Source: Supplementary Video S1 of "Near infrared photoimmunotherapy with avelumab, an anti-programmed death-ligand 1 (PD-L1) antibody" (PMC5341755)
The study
The authors attach the light-absorbing dye IR700 to avelumab, a human antibody against the surface protein PD-L1, and test the conjugate combined with near-infrared light as a tumour treatment, in cultured H441 cells (a human lung papillary adenocarcinoma line expressing PD-L1) and in mice carrying H441 tumours.

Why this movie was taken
It belongs to the cell-culture tests and follows H441 cells exposed to excitation light. In the paper's microscopy, cells on cover-glass-bottomed dishes were incubated with 3 µg/ml avelumab-IR700 for 6 h at 37°C and washed; the video's own labelling conditions are not listed separately, but are presumably the same. The view is a single greyscale panel that appears to be transmitted-light differential interference contrast (DIC), which shows cell shape and surface relief; no fluorescence channel is shown. One cell is in view. Frame interval, total duration and scale are not given, and no clock or scale bar is visible in the supplied frames.

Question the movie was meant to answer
Does the appearance of an H441 cell change during exposure to the light, and if so, how and how soon?

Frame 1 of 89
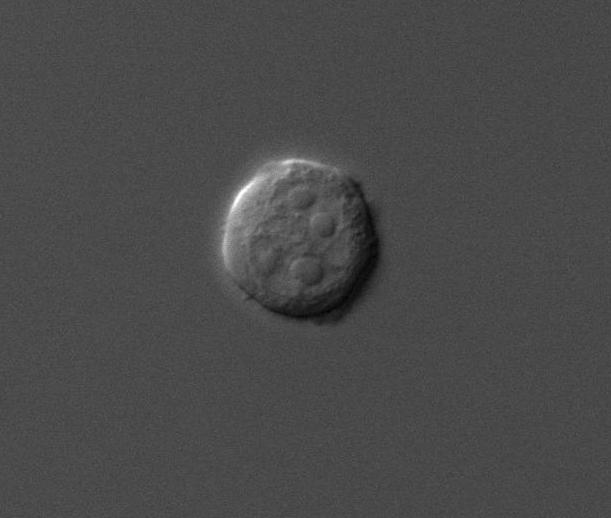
This is a single H441 lung adenocarcinoma cell, whose survival depends on a thin lipid membrane, backed by a cortex of actin, that keeps ions and water in balance. PD-L1 sits in that membrane, where it normally restrains T cells by engaging PD-1. Here it serves as an anchor: avelumab presumably carries IR700 to it, though some conjugate may have been internalised during a 6 h incubation. DIC cannot show where the dye is. In other photoimmunotherapy work, near-infrared light changes IR700 chemically and damages the membrane beneath the bound antibody, so water enters and the cell swells, blebs and bursts. The experiment asks whether that happens here.

For now the cell looks intact. Its margin is continuous and sharply refractile, its cytoplasm is finely granular, and no large blebs stand out, only a thin, uneven fringe and a tiny projection at the edge. The cell is nearly round, so it is probably little spread on the glass. Several smooth, rounded bodies lie inside; the clearest are shaded in the same direction as the whole cell, suggesting material denser than its surroundings. They are probably nucleoli in a large nucleus, though vacuoles cannot be excluded. This is the baseline for judging any later change.

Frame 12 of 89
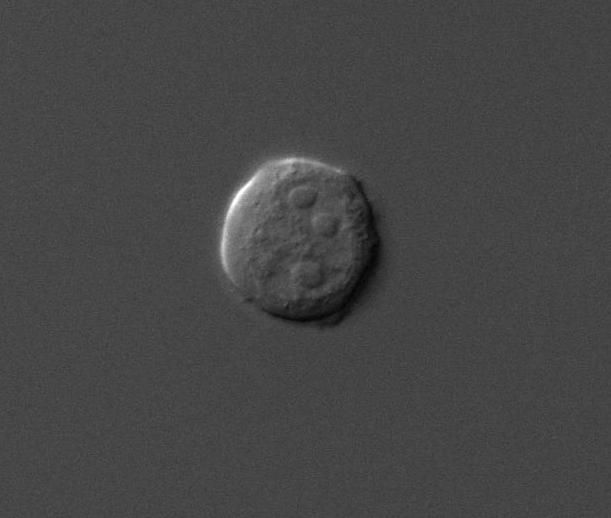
The cell is still nearly holding its volume: its membrane and cortex show no sign of failing. The refractile margin stays continuous, no large bleb forms, and the outline is at most a percent or two larger, too little to call swelling. If IR700 has already been excited, any water entry is not yet visible at the surface. The movie does not show when the light was switched on, so this is not a measured delay.

The clearest internal bodies keep their arrangement, which fits nucleoli held in one nucleus but does not rule out vacuoles. They do creep apart, by roughly 3 to 6%, steadily rather than in step with focus. The nucleus may therefore be starting to expand or flatten before the outline does, though these are shifts of only a few percent. The upper body sharpens while the lower ones and some of the granularity soften, probably because the focal plane or the rounded cell shifted slightly. The thin fringe along one edge is a little better defined. It may be a small membrane fold or ruffle, and it does not grow steadily like a swelling bleb.

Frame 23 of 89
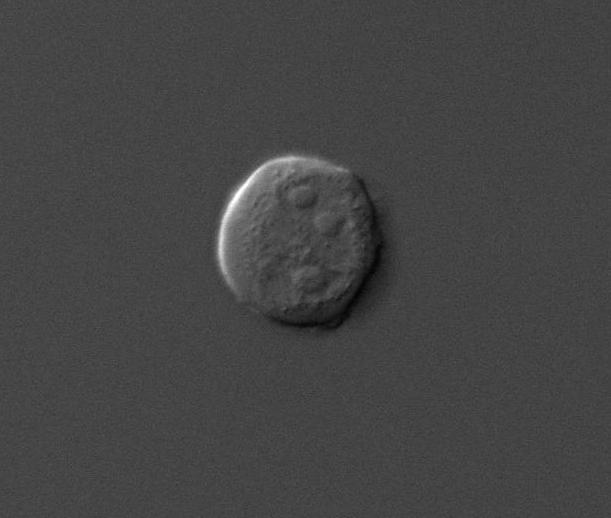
The cell may be starting to take on water. Its outline expands a little on several sides, by roughly 2 to 4% across, and the flattened stretches of its margin become rounder. More than half of this comes in one step that coincides with a refocus between frames 14 and 15; only 1 to 2% creeps in afterwards, so the outline alone is weak evidence. Early swelling from an ion leak would fit photoimmunotherapy damage, but slight flattening could give the same change, and DIC does not measure volume.

The internal bodies give a stronger sign. They keep their arrangement but move apart by about 8 to 11% for most pairs, and by less for the upper two. This separation climbs steadily across the focus change and exceeds the growth of the outline, so the body that holds them, probably the nucleus, seems to enlarge or flatten first.

The membrane and cortex still contain the cell: no large bleb forms and no contents escape. The bodies sharpen midway and then the lower two soften, which looks more like refocusing than dissolution. The granule-poor zone beneath the refractile margin looks broader, possibly from fluid entering the cortical cytoplasm, though focus could contribute.

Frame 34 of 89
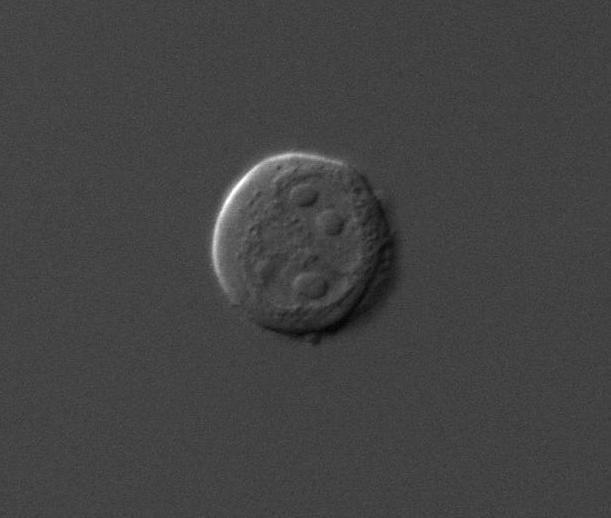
The cell is still enlarging, which strengthens the case for water entry. Its outline widens by roughly 7 to 10% and the angular lower flank rounds out. Part of this comes early and coincides with a focus shift, but the slower growth that follows continues while the internal bodies stay sharp, so refocusing alone is a poor explanation. Leaking ions drawing in water would fit; flattening onto the glass is still possible.

A smooth oval contour, probably the nuclear envelope, now encloses the three bodies, making nucleoli more likely than vacuoles. The lower nucleolus moves another 8 to 10% away from the upper two, while the upper two separate by only about 3%. The nucleus is therefore probably enlarging along with the cell, but the uneven spread means flattening or a slight turn could contribute.

The granule-poor rim persists along one side. The opposite margin grows rougher, with a blurred fringe and a small knob, perhaps membrane folds or tiny blebs where membrane and cortex loosen. No large bleb forms, and no contents visibly escape.

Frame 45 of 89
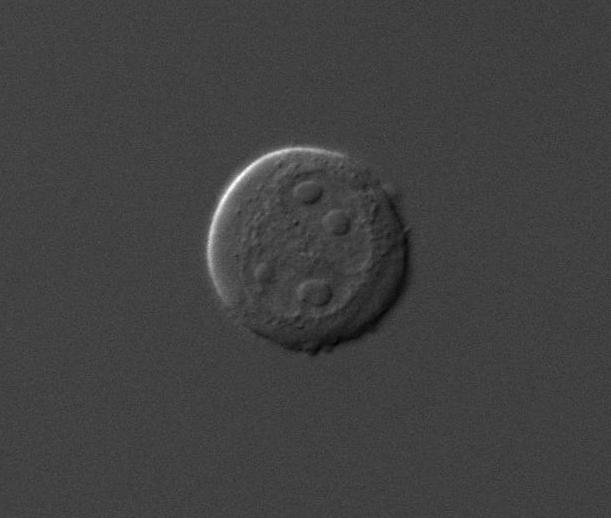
The cell is now swelling clearly, most likely because water is following ions across a leaky membrane. Its outline widens by about 10% on both axes in this interval. One step coincides with a focus change, but the growth continues smoothly afterwards. The body fills out to the loose fringe on its far flank, leaving a rounder, tauter margin, as if folded membrane is being used up as surface.

The nucleus now appears to be swelling too: all three nucleoli move apart by roughly 10 to 13%, including the upper pair that barely separated before. They keep their arrangement and do not obviously enlarge, so the nucleoplasm between them is probably taking up water. A fourth, fainter body near the nuclear edge becomes clearer, probably through focus.

Some flattening could still contribute, since DIC gives no height. Only small knobs and a short spike mark the margin; no large bleb forms and no contents visibly escape, so the membrane may be leaky to ions without having visibly ruptured.

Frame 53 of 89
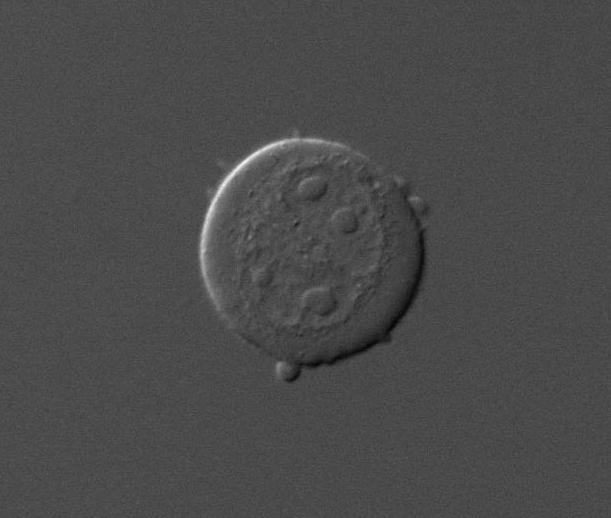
The cell keeps swelling, and its membrane now begins to bleb. It widens by another 10 to 11% on both axes in fewer frames than the previous rise took, so its expansion has probably quickened. All the nucleoli separate by about 12%, so the nucleus apparently swells with the cell, as expected if water and small ions pass freely through its pores.

Between frames 50 and 51 a smooth, spherical bleb, about a tenth of the cell's diameter, appears on the lower flank, then hardly grows. Smaller blebs bulge from the flank with the old fringe. Membrane has probably detached from weakened cortex there, letting internal pressure push it out, though DIC does not show actin.

A granule-poor rim now lies around much of the cell while organelles stay near the nucleus, suggesting dilute fluid fills the periphery. The nuclear contour fades, through swelling, lower contrast or focus. The main margin remains continuous, so rupture is not evident.

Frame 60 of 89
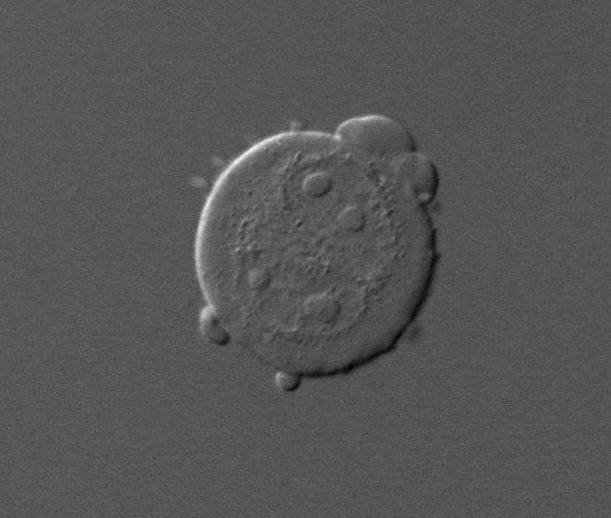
The swelling cell now blebs on a much larger scale, probably because its membrane is peeling off a weakened cortex. A smooth bleb bursts out beside the old fringe between frames 54 and 55. By frame 57 a broader one, about a third of the cell's diameter, has joined it; both then enlarge only slowly. This jump and slowdown fit sudden detachment followed by near-balance between pressure and membrane tension. On the opposite flank, a small bleb enlarges by frame 60, while the earlier lower bleb hardly changes.

Granules stay behind at the base of the large blebs, so mainly fluid cytosol seems to fill them. In healthy cells, actin and myosin usually rebuild beneath a bleb and retract it; none retracts here, though the unknown frame interval limits that comparison.

The cell body still widens by about 7%, and its nucleoli separate by 6 to 11%, so blebbing has not stopped water entry. The bleb membranes remain continuous, with no visible rupture.

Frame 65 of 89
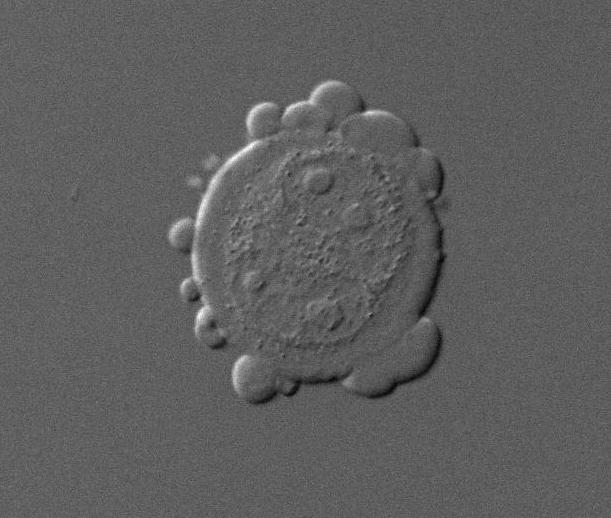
Blebbing has spread around most of the cell, and it comes in bursts. A large bleb breaks out on the lower flank between frames 60 and 61 and gains a second lobe by frame 62, while a small knob near the older pair inflates into a new bleb. Frames 63 and 64 are comparatively quiet. Then about five new blebs appear together by frame 65, some on margin that had stayed smooth.

The cell body hardly widens across that last step, so a long gap between frames is a less likely explanation. Pressure had probably been rising everywhere until weakened membrane-cortex attachments gave way at several sites almost together; a sudden cortical failure is also possible. The blebs are nearly granule-free and none retracts.

Over the whole interval, the cell body widens by only about 4%, while the nucleoli separate by 5 to 12%, most for the lower one, so the nucleus probably still takes up water as fluid enters the blebs. The nucleoli begin to look slightly larger as well as fainter, perhaps because they too are being diluted, though focus could contribute. The bleb membranes remain continuous, and no contents visibly escape.

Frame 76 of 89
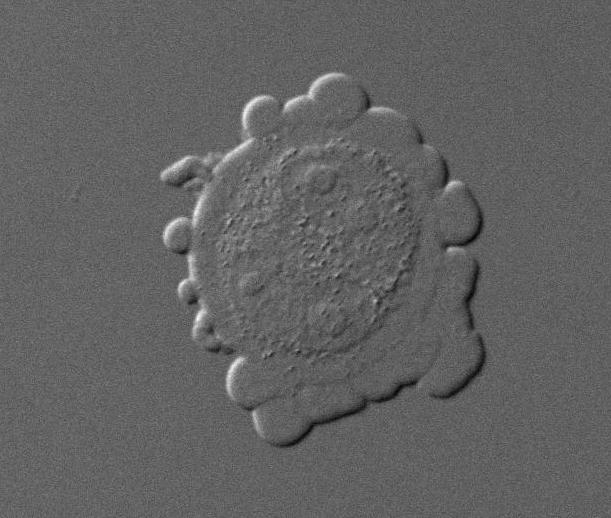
The membrane is now detaching sideways as well as outward, so separate blebs join into a broad, lobed skirt of nearly granule-free fluid. On the lower flank, a new bleb present by frame 67 has spread along the margin to its neighbour by frame 69, and a larger lobe appears by frame 71. The pattern of quiet and burst continues on another flank: a bleb appears by frame 72 and extends down to a new lobe by frame 74, then little changes. That lobe pushes out over an older bleb whose edge persists as a faint inner contour, perhaps old cortex or simply overlap.

The cell body widens only 1 to 2%, while most nucleoli separate by roughly 4 to 7%, so incoming water probably now expands mainly the blebs and nucleus. The nucleoli themselves broaden by about a tenth or slightly more as they lose contrast, so they no longer seem to resist dilution. Small knobs on the far flank lengthen abruptly into a bent projection by frame 72, possibly a bleb constrained at its base.

No large bleb retracts, and granules stay inside. Fading relief may reflect dilution, focus or protein leakage, but no rupture is visible.

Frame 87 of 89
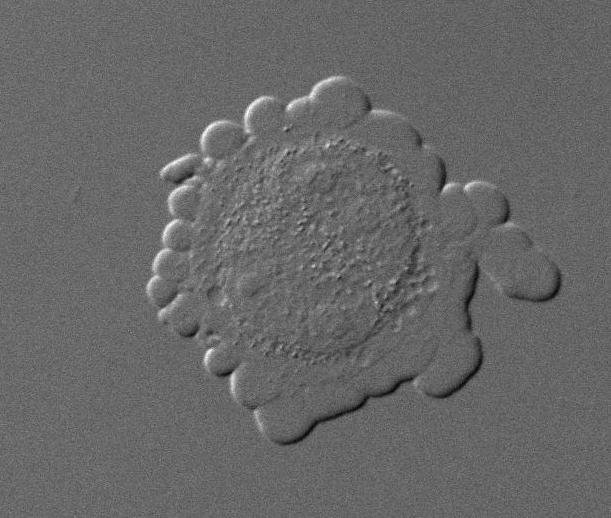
The cell has now lost attachment between membrane and cortex around nearly its whole edge, and pressure finds a new outlet. The last long smooth stretch of margin, beside the bent projection, gains several blebs in one burst between frames 76 and 77, and by frame 83 a chain of them lines that flank, after which it hardly changes.

On the opposite flank, a thin finger emerges between two older blebs by frame 81, lengthens on a narrow neck by frame 83, then inflates into a broad lobe by frame 85. The neck then opens: by frame 86 the lobe's base has spread against the older bleb, and a bead at the junction inflates into a second lobe by frame 87. Fluid was probably forced first through a small gap in the cortex, which the peeling membrane then widened. The outline stays continuous, so open rupture is not visible.

Body width and nucleolar spacing barely change, so nuclear swelling has apparently stalled. Some granules, with a smooth rounded body among them, now lie beyond their earlier boundary toward the finger's base, perhaps carried by flow or freed from a failing cytoskeleton. The old margin and nucleoli fade further, consistent with dilution, protein leakage or focus.

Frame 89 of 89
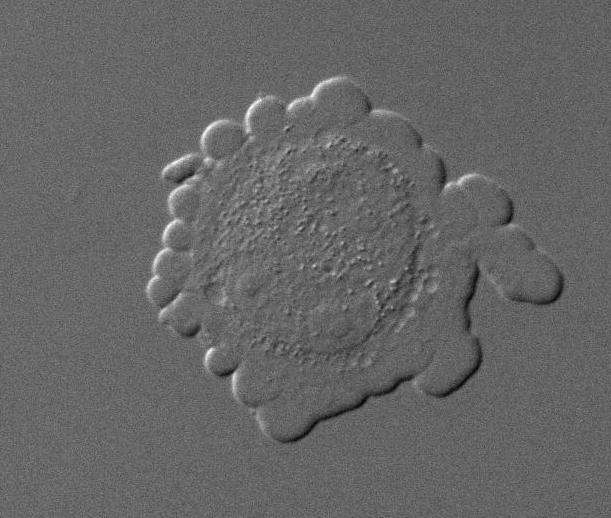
The cell ends the movie swollen and ringed with blebs, still driving fluid through the same outlet. Between frames 87 and 88, the lobe at the finger's base widens, the notch with its neighbour shallows, and the finger shifts slightly outward; frame 89 adds little. Membrane there probably peeled farther from the cortex in another burst.

Smooth, rounded bodies beside the nucleus become more distinct, including a ring-like one in frame 88. Their shading appears reversed relative to the cell's, suggesting dilute contents, so they may be swollen organelles or vacuoles, although focus contributes. The nucleoli stay faint and regain little contrast, so their fading is not a passing blur; dilution or protein loss would explain it, though a lasting focus offset cannot be excluded.

The cell changes gradually, then catastrophically, as photoimmunotherapy membrane damage would predict. No bleb has retracted and no open rupture is seen, but DIC cannot establish death or small-molecule leakage. Without a light-onset mark, frame interval or unexposed control, the movie alone gives neither the delay nor proof of cause.

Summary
This H441 cell probably presents PD-L1-bound avelumab-IR700 at its membrane, which, with the actin cortex, must keep ions and water in balance. The cell looks intact at frame 1, and its outline is almost unchanged at frame 12, although its nucleoli are already creeping apart. The outline may begin widening by frame 23 and is clearly larger by frames 34 to 45; by frame 53 the body is about 1.4 times its starting width. Nucleoli move apart together, and a granule-poor rim appears, as expected if ions leak, water follows, and cell and nucleus swell.

Membrane then apparently detaches from the cortex. A small bleb appears between frames 50 and 51, a large one between 54 and 55, and bursts spread blebs around most of the cell by 65. Blebs merge into a skirt by 76, while body widening nearly stops and the nucleoli broaden and fade. By 87 blebs ring almost the whole edge and fluid has inflated a finger-like outlet whose neck then opens. At frame 89 no large bleb has retracted and no open rupture is visible.

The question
The movie answers this partly. The cell's appearance does change: it swells gradually (suggestive by frame 23, clear by 34 to 45), then blebs abruptly (first between 50 and 51, large from 54 to 55, nearly all round by 87). "How soon" can be given only in frames, because light onset and frame interval are unknown; the video's legend says only "immediately after exposure". The legend also mentions rupture of vesicles, but no bleb visibly bursts here. Swelling followed by blebs that enlarge and fuse was also seen in other cell lines after photoimmunotherapy, before they ruptured [PMC5732807]. One cell without an unexposed, unlabelled or light-only control cannot show that conjugate plus light caused the change. DIC cannot separate swelling from flattening: 1.4-fold widening in every direction would nearly triple the volume, whereas those other cells gained only about 15 to 41%, so flattening may contribute. DIC also does not establish permeability to dyes, lysis or death.

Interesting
1. The nucleus seems to expand earlier and more than the cell body. Nucleolar separation rises from the first frames, and from frame 1 to 76 the upper and lower nucleoli separate nearly twofold, against roughly 1.6-fold body widening. The nucleoli keep their size until about frame 58, then broaden by roughly a fifth to a quarter by frame 76 as they fade. Nucleoplasm may swell first and nucleoli yield later, or the nucleus may flatten. Confidence is high for the separation, moderate for the nucleolar enlargement, low for the cause. Test with three-dimensional imaging of labelled chromatin, nucleoli and envelope.

2. Blebs arise in bursts separated by quieter periods, with about five new ones together by frame 65. Pressure may reach a shared threshold, or the cortex may fail widely. Confidence is high for clustering in frames, low for mechanism. Test with evenly timed membrane and actin imaging, adding osmotic support or myosin inhibition.

3. Blebs do not retract, and rounded, apparently dilute bodies become clearer beside the nucleus by frame 89. Cortical repair may have failed, perhaps from ATP loss, while organelles swell. In other cells, a new cortex forms within about 10 to 30 s and retracts the bleb over 1 to 2 min [PMC4632591], so the unknown frame interval limits this comparison. Confidence is moderate for non-retraction, low for organelle identity. Test with actin, ATP, mitochondrial, ER and lysosomal reporters.

